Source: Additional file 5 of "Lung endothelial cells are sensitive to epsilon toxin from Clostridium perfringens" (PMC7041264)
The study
The authors test whether and how epsilon toxin (Etx), a pore-forming protein from the bacterium Clostridium perfringens, acts on cultured mouse lung capillary endothelial cells (the 1G11 line), using the dog kidney epithelial line MDCK for comparison.

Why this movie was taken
It is one of a set of live recordings of 1G11 or MDCK cells exposed to Etx or to its prototoxin, pEtx. Here 1G11 cells get 50 nM pEtx, the precursor not activated by trypsin, used as the negative control, at 37 °C for about 120 min. Grey is differential interference contrast (DIC), showing cell shape. Red is propidium iodide (PI), added 5 min before pEtx, which marks nuclei of dead cells. Single panel, DIC and PI overlaid, Zeiss LSM 880 confocal microscope. One image about every 77 s; the printed clock (top left) runs from 0 to about 1 h 56 min. The red label reads "1G11 pEtx". Scale bar 20 µm.

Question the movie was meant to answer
What happens, if anything, to cell shape and PI staining in 1G11 cells during exposure to pEtx?

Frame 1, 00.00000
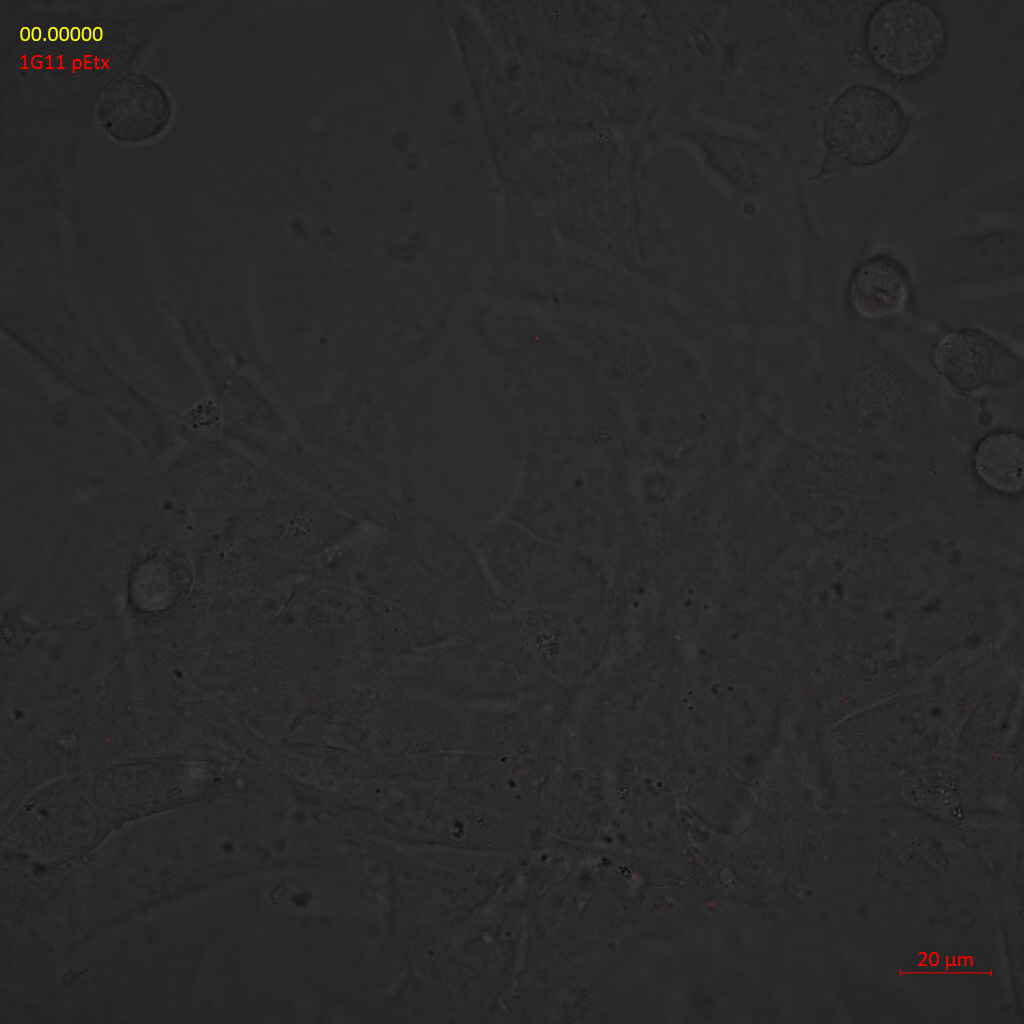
These mouse lung capillary endothelial cells form a thin sheet, which in a vessel would line the lumen and control what passes into tissue. Each cell's plasma membrane keeps its ion gradients and volume, and keeps out PI, which fluoresces strongly only after reaching nucleic acid through a breached membrane.

Epsilon toxin attacks that barrier. From other work, proteases trim both ends of the prototoxin, and loss of the C-terminal peptide lets membrane-bound monomers assemble into heptameric pores [PMC3140917]; in sensitive cells, these cause swelling, blebbing and death. Untrypsinised pEtx can still bind but is inactive, so this control asks whether the precursor, or filming itself, harms the cells. It would also reveal activation by the cells' own proteases.

At the start the cells look viable. Most are flat and overlapping, with long thin edges, dark cytoplasmic granules and, in the elongated cells at lower left, smooth oval outlines that are probably nuclei. No nucleus is filled with PI. Faint specks lie over granular cell regions and some rounded cells but are nearly absent from a smooth, thin area, so many are probably natural fluorescence or dye in small granules. Several cells, mostly at upper right, are already rounded, some with a tapered attachment. They may be dividing or poorly attached, but their nuclei too exclude PI, so rounding here is not evidence of death.

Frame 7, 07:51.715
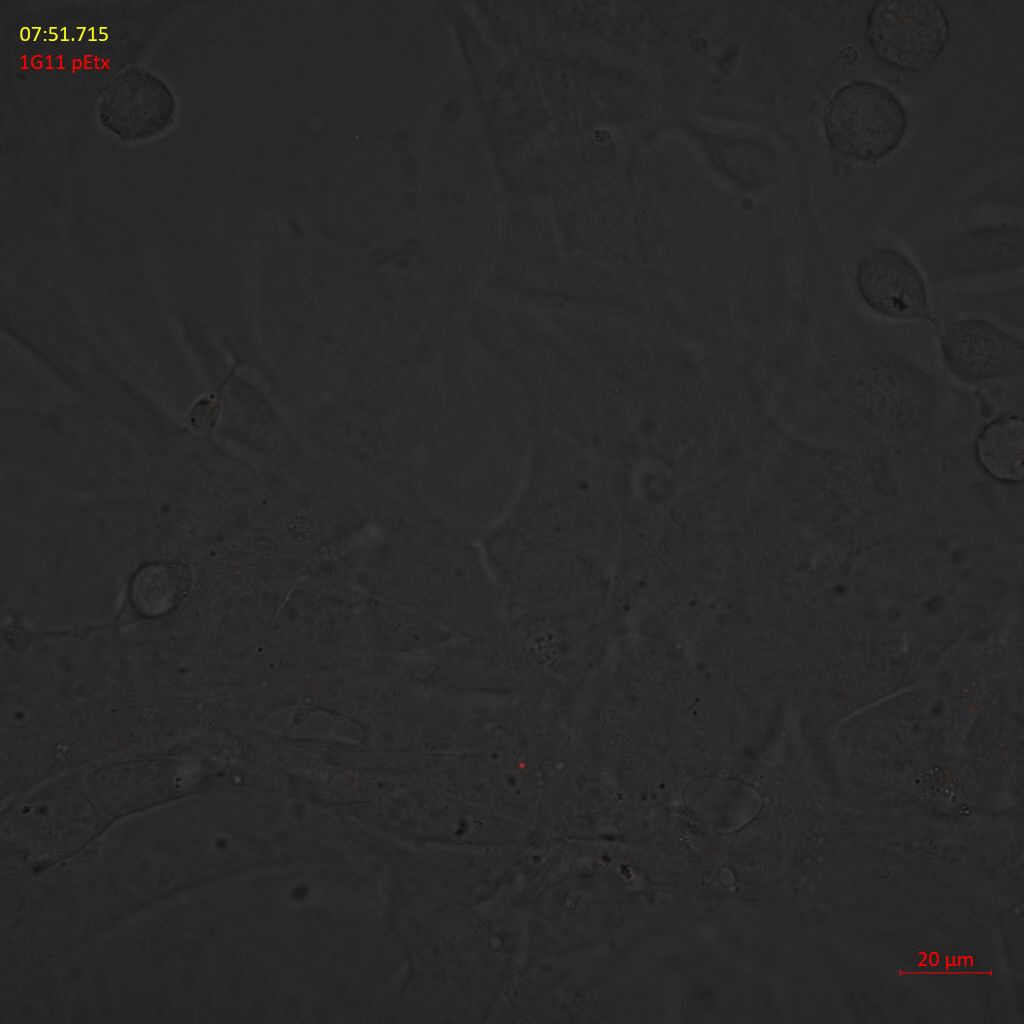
The cells keep their membranes intact and go on remodelling their shape through the first eight minutes, as living, contractile cells do. No nucleus takes up PI. A single bright speck among the flat cells persists over the last few frames, but at about 1 µm it is far too small for a nucleus, so it is probably debris or a DNA fragment.

The clearest changes are in the rounded cells at upper right. One draws in its tapered tail and becomes nearly spherical, probably as cortical actomyosin tension outweighs its adhesion. Lower down, a round cell becomes pear-shaped, and it and its neighbour now taper toward a thin shared thread. They could be daughters late in cytokinesis, joined by a bridge, or simply two cells linked by a retraction fibre; no earlier division is visible to decide.

The flat cells show only small edge shifts, without evident blebbing or widespread swelling. This fits pEtx forming no lethal pores so far, but it is still early.

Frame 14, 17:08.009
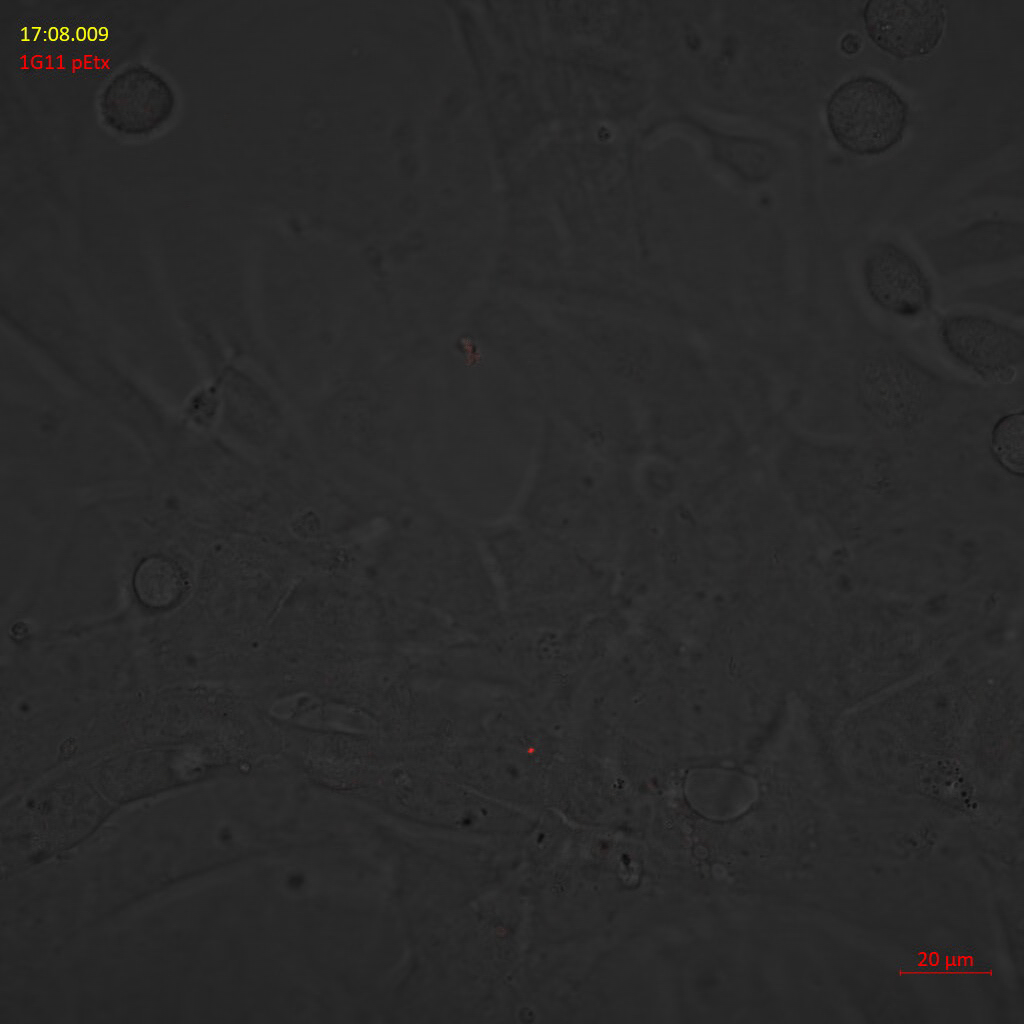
The endothelial cells still keep PI out of their nuclei at 17 minutes while their edges and attachments continue to move, so pEtx has produced no detectable lethal permeabilisation. The 1 µm PI-positive speck drifts only about 3 µm without spreading into a nucleus, which supports debris or a DNA fragment. A fainter, ragged PI-positive clump about 5 µm wide has newly arrived over the flat cells. No cell there changes to account for it, so it is probably drifting debris.

The two tapered cells at upper right become smoother ovals, and their shared thread is no longer clear. They may be pulling apart, but a slight focus change could also hide the thread, so late cytokinesis remains unproven. Among the flat cells, a lens-shaped outline lengthens to about 23 µm; it could be a gap opening as neighbours contract, or a thicker cell margin. These changes are local and gradual, without the widespread swelling or blebbing expected of pore-damaged cells.

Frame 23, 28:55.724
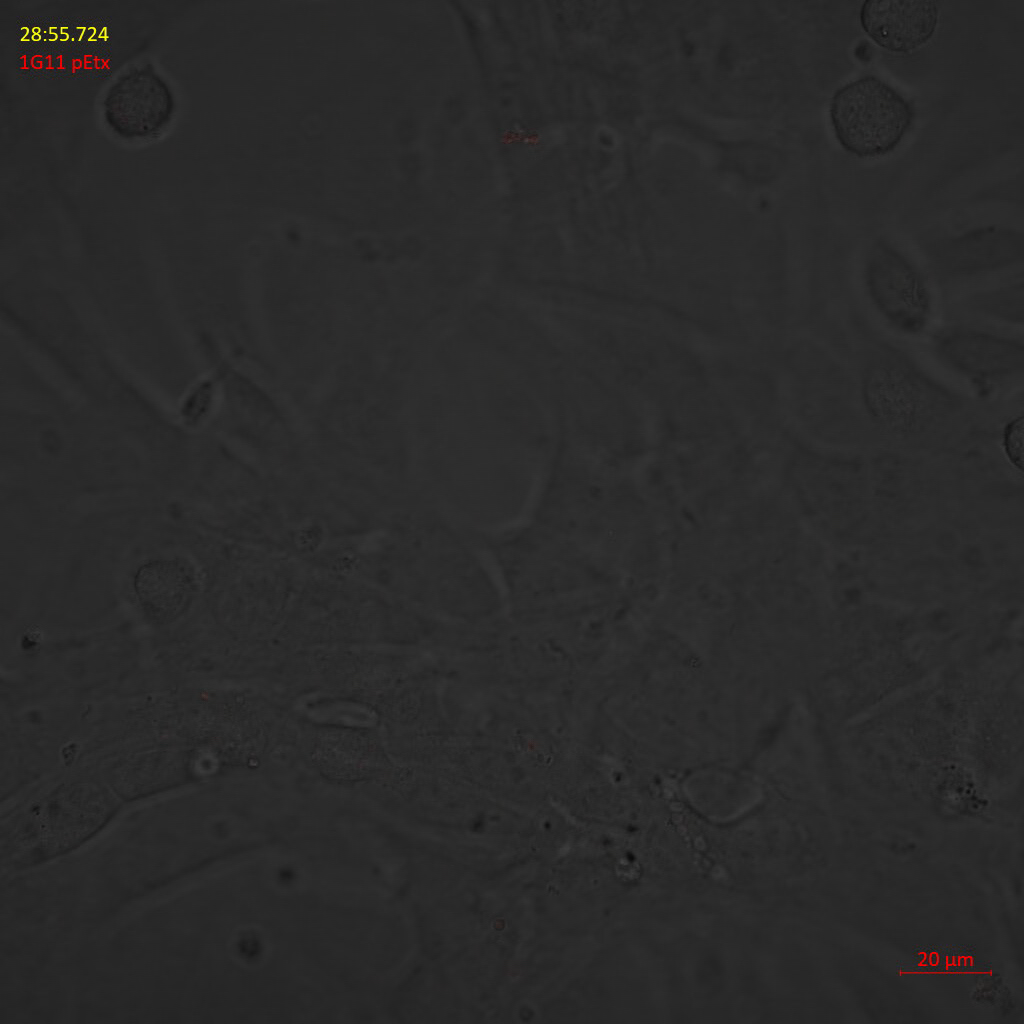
At nearly 29 minutes the endothelial cells still exclude PI from every visible nucleus, and some once-rounded cells appear to be spreading rather than swelling. The upper cell of the tapered pair narrows to a point at each end, while its neighbour loses its crisp rim. The small round cell at left also fades and gains a tapered base. The focal plane is probably rising, because fine detail in the flat sheet has blurred steadily since the start while the rounded cell above the pair stays crisp. Cells that fade with the sheet therefore probably lie lower than that rounded cell, as renewed adhesion would make them, though fading alone cannot prove it. The rounded cell above the pair becomes angular, suggesting uneven cortical tension or new attachments.

The lens-shaped outline shortens from about 23 to 19 µm; a partly closing gap, or a higher view of a thick margin, would both do this. A chain of small vesicles near another flat-cell edge is clearer; these could be vacuoles or local blebs, but no nearby nucleus takes up PI. The ragged PI-positive clump travels nearly 50 µm across the cells, strongly supporting loose debris, and the bright speck has dimmed.

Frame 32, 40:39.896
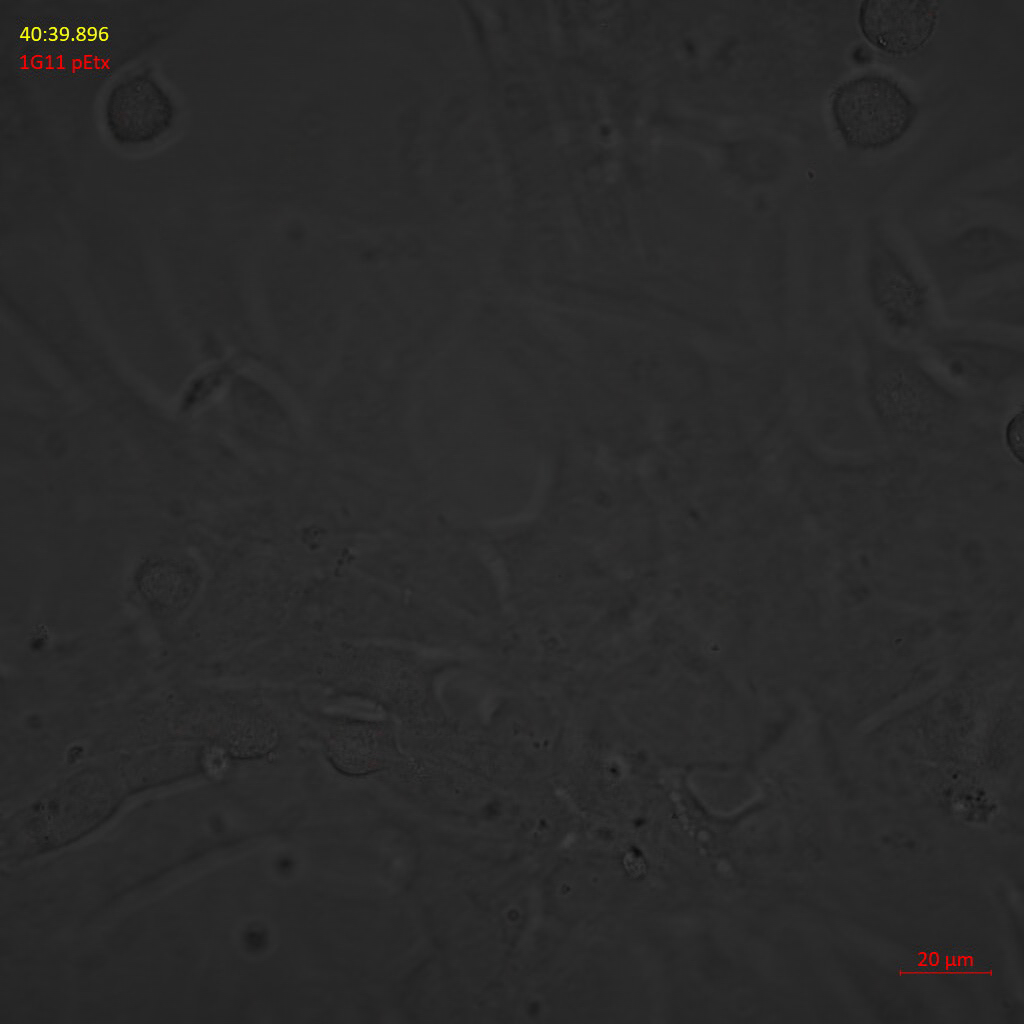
The endothelial cells still hold a PI barrier at 40 minutes, and the rising focal plane now shows the upper parts of the sheet. Beside the lens-shaped outline, a granular bulge about 14 µm wide gains a sharp lower margin within a few minutes and then stays nearly constant. A second granular cell body, next to a bright vesicle cluster, sharpens in the same minutes. Because both appear together while the thinner cells go on blurring, they are probably thick perinuclear regions coming into focus, although contraction could also raise them. A pore-swollen cell would be expected to keep enlarging. Nearby, a curved, lobed outline also emerges and persists, either a small gap or a raised cell edge. The lens shortens further, to about 14 µm, which focus could explain as well as closure of a gap.

The tapered cells at upper right become less distinct, consistent with flattening below the focal plane, while the rounded cell at upper left turns more angular, perhaps by pulling on attachments. The vesicle chain fades instead of growing, which weakens the bleb reading, although focus may contribute. The PI-positive clump has drifted away and the bright speck is gone, leaving no nuclear staining.

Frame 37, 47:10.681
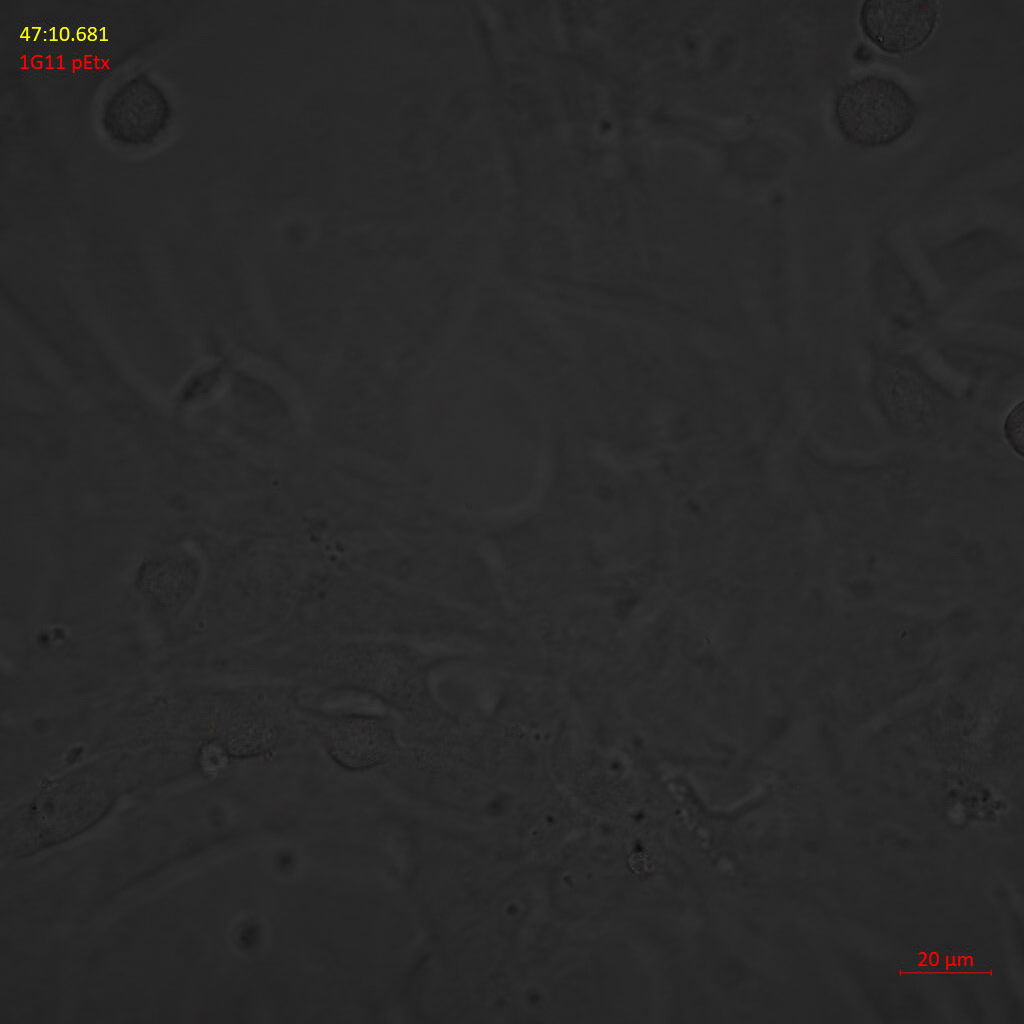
The endothelial cells still exclude PI from every visible nucleus at 47 minutes, and their shape changes remain slow and local. The granular bulge beside the lens-shaped outline becomes slightly rounder but stays about 14 µm wide, which favours a stable thick cell region, perhaps around a nucleus, over a pore-swollen cell. The lens also keeps its length of about 14 µm.

The angular rounded cells at upper left and upper right regain smoother contours without clear enlargement. Their cortical tension has probably evened out or local attachments have loosened, so the earlier angularity did not lead to spreading. By contrast, the tapered pair nearly disappears: the upper cell loses its granular body and its partner is no longer distinct, probably because both now lie low in the sheet while the focal plane rises. The granular flat cell beside them, visible since the start, stays in view. The small cell at left becomes more triangular, consistent with continued adhesion. Near the vesicle chain, a polygonal outline becomes more open and angular, probably as thin cell margins shift. The vesicles persist without obvious growth, giving no sign of progressive blebbing.

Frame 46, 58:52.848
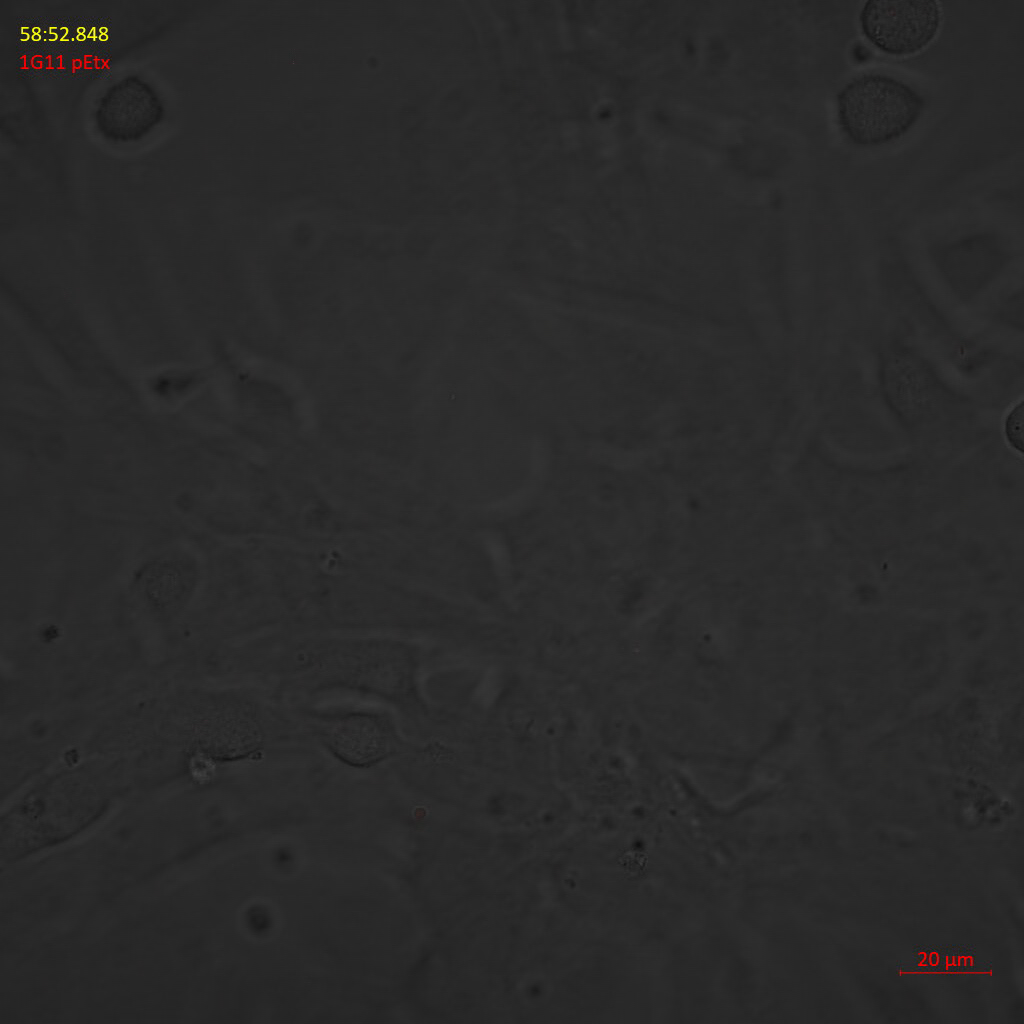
The endothelial cells still exclude PI from every visible nucleus at nearly 59 minutes, and their movements remain those of adherent, contractile cells. At upper right, the recently smooth rounded cell becomes angular within a few minutes and then draws out a blunt point on one side. It does not visibly enlarge, so a local attachment is probably pulling on its cortex; pore-driven swelling should instead push it toward a larger sphere. Below it, the tapered pair is no longer distinguishable, probably flattened beneath the focal plane. The granular flat cell beside them now shows a clearer spindle-shaped edge, more likely its upper part coming into focus than a cell rounding up.

In the flat sheet, a granular cell region and the bright vesicle cluster at its margin shift together by about 3 µm, probably as the cell body creeps. The granular bulge keeps its width, and the vesicle chain shrinks to a compact cluster, weakening the bleb reading again. A drifting sphere about 3 µm wide is dark and PI-negative in the two preceding images and becomes PI-positive only in the latest one. It is too small for an intact nucleus and is probably debris crossing the confocal section.

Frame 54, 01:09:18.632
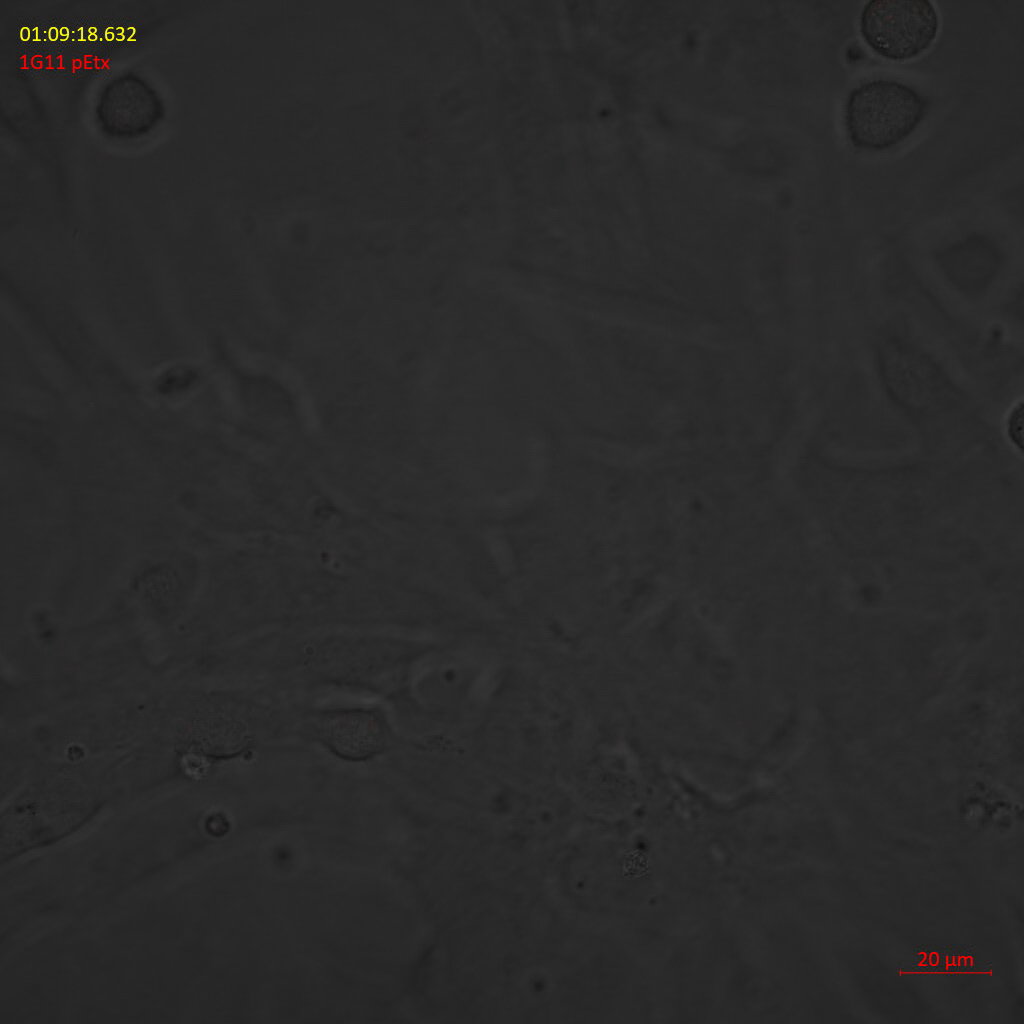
The endothelial cells still keep PI from filling any nucleus at 69 minutes, so the precursor has caused no clear lethal permeabilisation. Weak, grainy PI-channel signal lies over the uppermost rounded cell, as it did in the first minutes, and builds slightly from about 66 minutes. It stays with the cell without outlining a nucleus, so it is probably natural fluorescence or dye held in granules. A few specks also show in the granular bulge. Neither cell swells; a dying cell's signal should become far stronger and take nuclear shape. The PI-positive sphere loses its signal by the next image, yet a dark sphere of the same size keeps shifting nearby, as debris leaving the confocal section would.

At upper right, the pointed cell pulls its tip back into a rounded triangle without enlarging, probably because the attachment there weakens. The granular bulge keeps its width and lower margin, again arguing against progressive swelling. A larger sphere about 5 µm wide, without clear PI signal, drifts in, stays beside the flat cells from about 63 minutes and still edges along by about 3 µm, so it is probably a loose fragment rather than a bleb. Near the right edge, clustered vesicles look rounder; vacuoles, local blebs or a focus change could explain this.

